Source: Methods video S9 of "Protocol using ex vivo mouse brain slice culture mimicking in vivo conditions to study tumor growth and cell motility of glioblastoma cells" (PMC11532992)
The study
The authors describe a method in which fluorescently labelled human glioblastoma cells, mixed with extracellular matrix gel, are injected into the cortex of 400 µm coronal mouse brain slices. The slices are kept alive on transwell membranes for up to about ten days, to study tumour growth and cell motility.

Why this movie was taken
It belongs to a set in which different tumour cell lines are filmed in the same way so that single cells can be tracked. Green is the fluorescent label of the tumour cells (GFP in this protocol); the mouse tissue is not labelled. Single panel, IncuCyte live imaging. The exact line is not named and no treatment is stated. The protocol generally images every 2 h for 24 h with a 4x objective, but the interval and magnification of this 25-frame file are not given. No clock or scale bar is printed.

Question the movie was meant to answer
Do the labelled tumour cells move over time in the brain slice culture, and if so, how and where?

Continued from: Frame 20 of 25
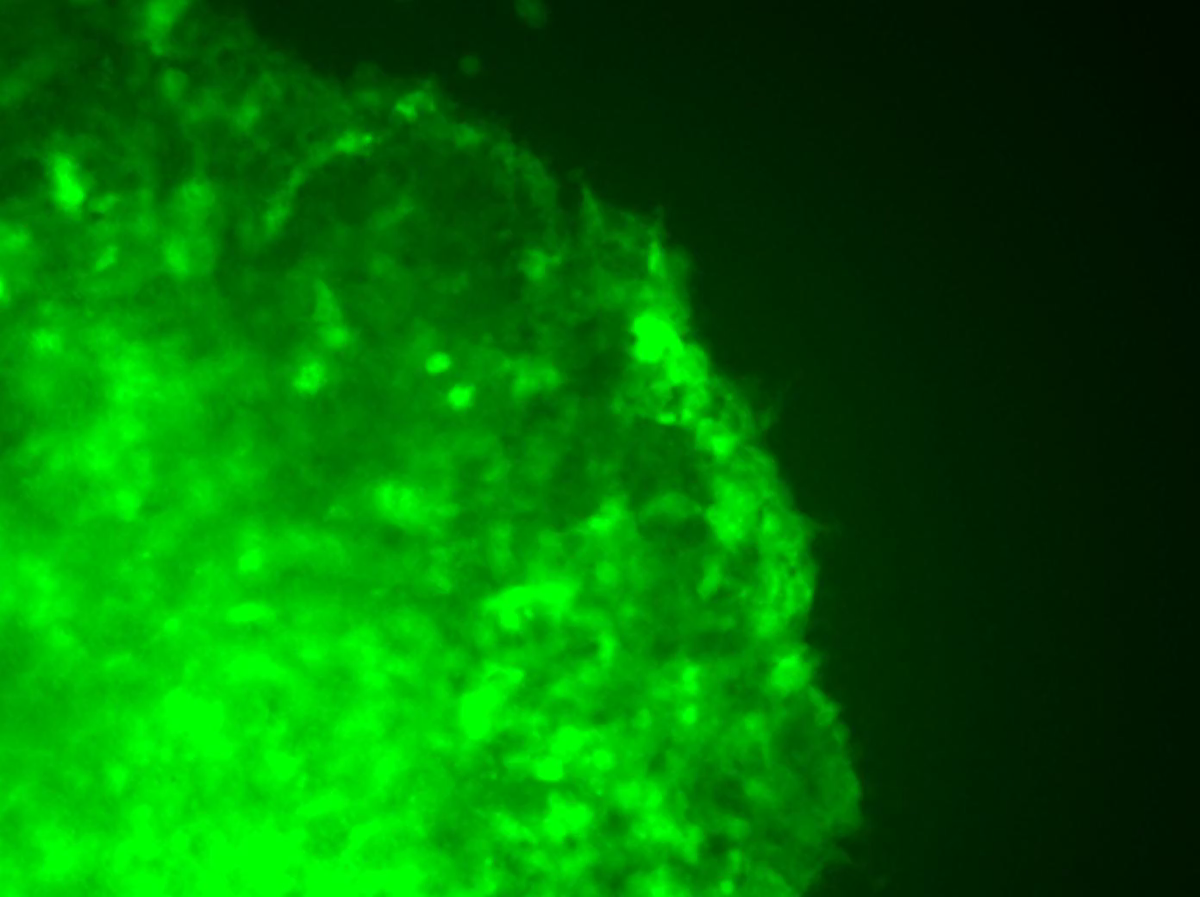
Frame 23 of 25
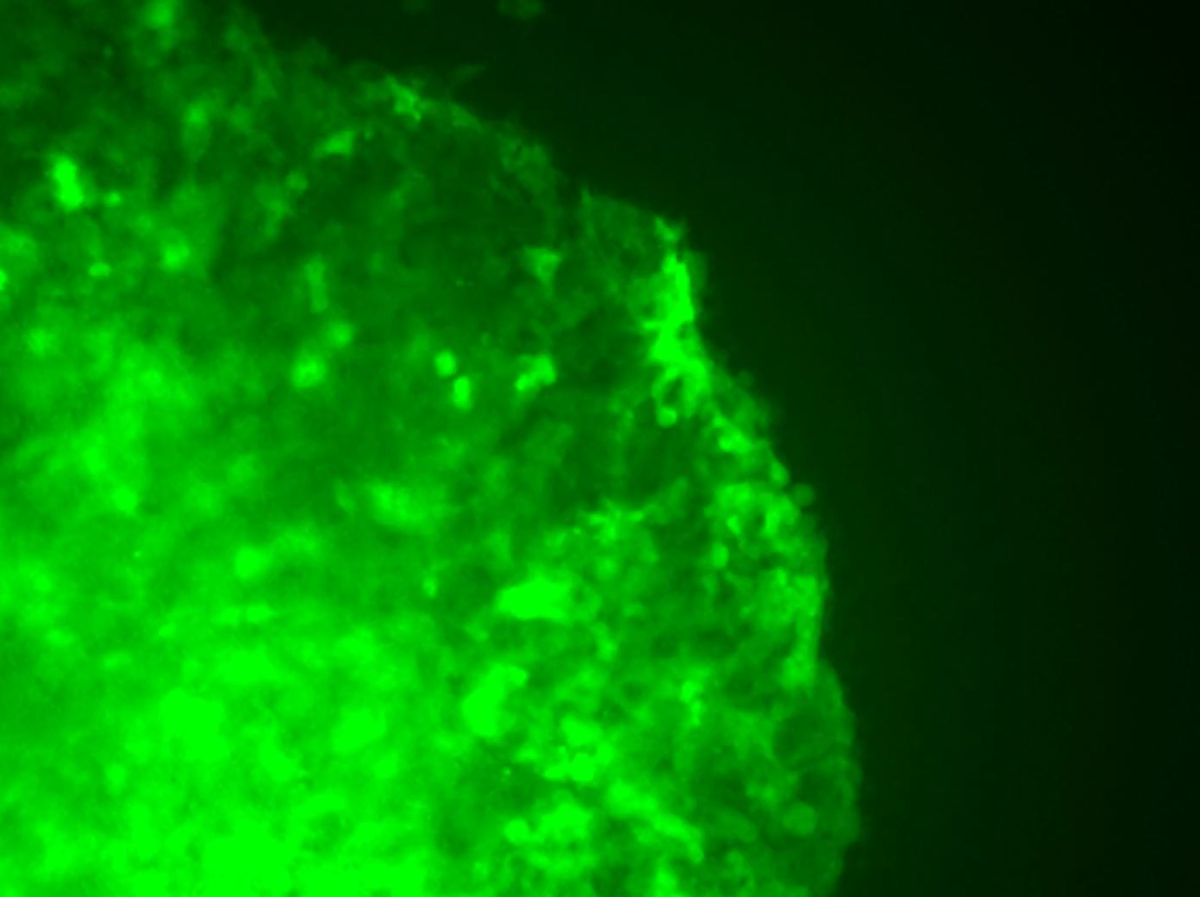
The front still advances, but unevenly: the flank gains about half a cell width, much as before, while the lower corner stops moving outward but quickly fills in beneath, losing its spikes. The faint body stranded beyond the corner is gone from the start of this interval, probably out of focus or taken into the filling margin. On the shoulder, a thin sheet of tumour cells closes the notch between two points. Both fillings fit probe-then-fill.

Along the flank, the rim stays pointed and becomes taut, then suddenly beads into rounded bodies, suggesting released attachments and cortical contraction. They stay beside the margin, so this is not clear escape; blebbing or dying cells could look similar.

The brightest cluster changes from a compact bulb to a branched strand along the rim, probably as its cells spread. A ring re-forms at its base, so the earlier break-up was not final. The arch across the dark pocket becomes an oblique strand.

Beyond the upper rim, the rounded outlier gives way to a spindle shape, probably by respreading, although a new rim protrusion could overlap it. The stretched strand on the shoulder fades, possibly through focus, while the deep arc, already reduced to a bar, thickens into a compact mass.

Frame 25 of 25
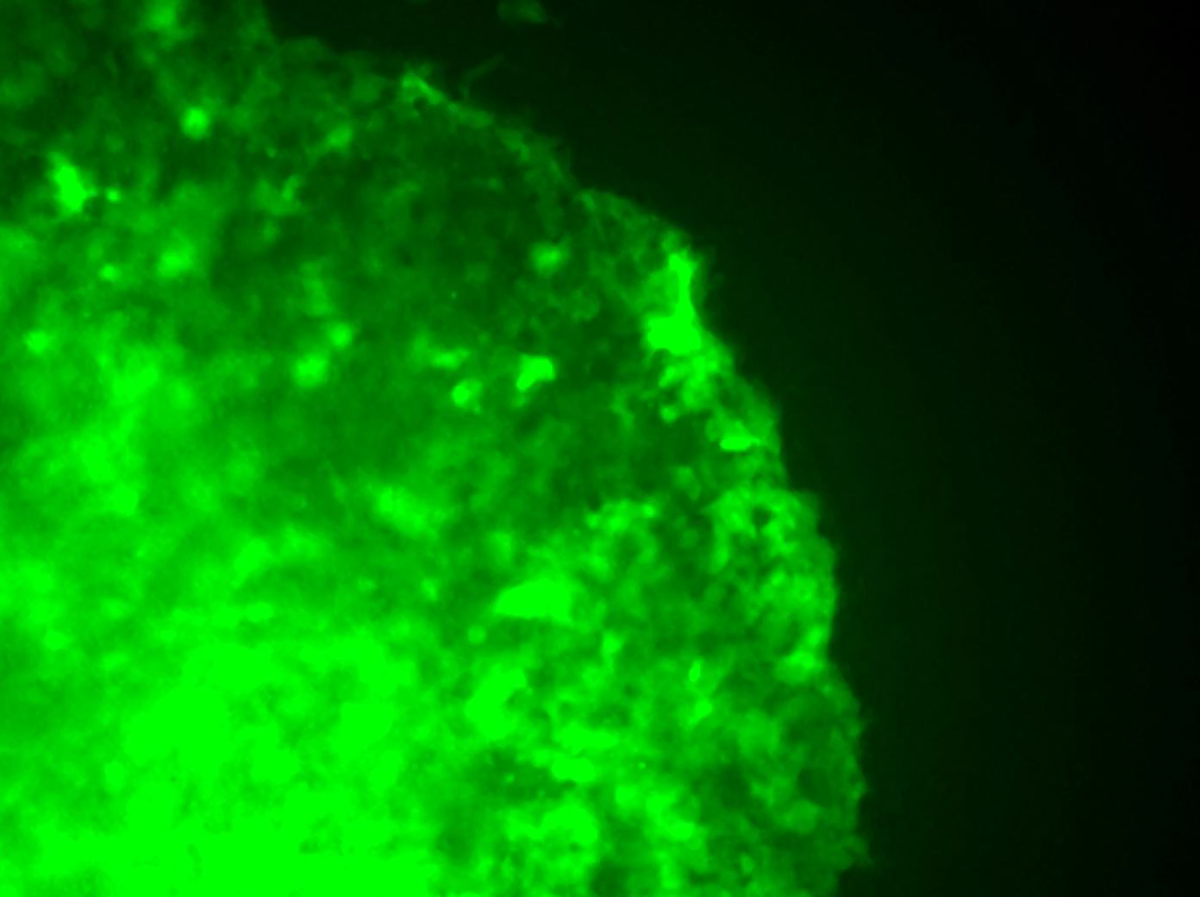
The flank's beaded rim cells have respread into a continuous margin: one rounded body still protrudes at first, then a filled, angular shelf occupies its place. This recovery favours temporary contraction over the cell death I considered at frame 23, though one frame cannot exclude that this cell was lost. The flank gains about a quarter of a cell width in these two frames, close to its earlier pace, while deep cells hold position, and the lower corner again carries a few short spikes, so its cells have probably resumed probing.

The last frame is shown with stronger contrast, so only shape changes count. The brightest cluster draws in its upper tip and thickens into a compact mass, and the ring at its base breaks up again. Nearby, a paired body merges into one compact shape and a pointed cell rounds up, both consistent with changing adhesion and tension, though overlap could mimic merging.

The spindle beyond the upper rim thins but stays put. Overall, these tumour cells do move, mainly by local rearrangement and slow collective spreading at the margin; one faint body left the lower corner briefly, but I see no clear sustained single-cell invasion.

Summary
GFP-labelled glioblastoma cells behave as a cohesive, crowded colony whose rim spreads outward while its members keep changing shape and contacts. The interval is unknown, so times are frame numbers. At frame 1 the rim is mostly smooth, with a few fine protrusions and outlying cells. The flank then advances at a fairly even pace, roughly half a cell width every three frames, past nearly fixed deep cells, so this is real spreading. The single whole-field jump at frame 8 runs along the flank and does not account for it. The upper rim joins from about frame 11. Frames 14–20 show probe-then-fill: spikes extend and withdraw, the margin fills in, and outlying cells are lost where the rim reaches them. By frame 25 the flank has gained roughly three to four cell widths, the upper rim about two. Rim cells bead at frame 23 and respread by frame 25, probably through temporary contraction. Crowding may push and rim cells may pull; the film shows neither force directly.

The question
Yes, the tumour cells move, but the movie answers the question only partly. Collective spreading is clear along the flank, lower corner and, later, the upper rim, best seen by comparing frames 11, 14, 20 and 25 with the deep cells. Inside, cells round, spread and form or lose rings throughout. Single-cell motion is limited: the cell beyond the flank moves away at frame 11, halts at frame 14 and merges with the rim or leaves focus by frame 17; a faint small body leaves the lower corner, travels about two cell widths between frames 14 and 17, halts, and is gone at frame 21. I see no sustained single-cell invasion. A sibling film of the set shows a different behaviour: tumour cells lie scattered beyond the mass, and one spindle-shaped cell crawls more than its own length. Dense overlap prevents reliable tracking in the core, the unlabelled surroundings could be brain or bare membrane, and speeds cannot be calculated without interval or scale.

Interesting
1. Outward displacement is graded: almost nothing in the deep core, one to one and a half cell widths midway, two to three in rim tissue, and three to four at the margin itself. The outer zone therefore stretches or loosens as it spreads. Confidence is moderate, since cells change shape and overlap. Sparse nuclear labelling with fixed slice landmarks would map displacement; blocking proliferation, or separately myosin II, would help separate pushing from pulling.

2. Protrusions and outposts are repeatedly overtaken by the margin, so cell–cell adhesion may restrain escape. The pattern is fairly secure, the cause speculative. In paediatric glioma cells, N-cadherin loss lets more cells leave the collective, but speeds spreading on matrix and slows it on neurons or astrocytes [PMC10937189]. Lowering N-cadherin here, with brain and matrix labelled and imaging in three dimensions, could show whether cells detach, what they are probing, and whether lost outposts truly rejoined.

3. Rim cells bead and then respread within a few frames, some inner cells round without visible daughters, and one outlier appears as two bodies at frames 12–13 and as one again at frame 14. This could be cycling actomyosin tension rather than mitosis or death. Confidence is low to moderate. An F-actin reporter, a chromatin label, a caspase dye and a ROCK inhibitor would distinguish these.

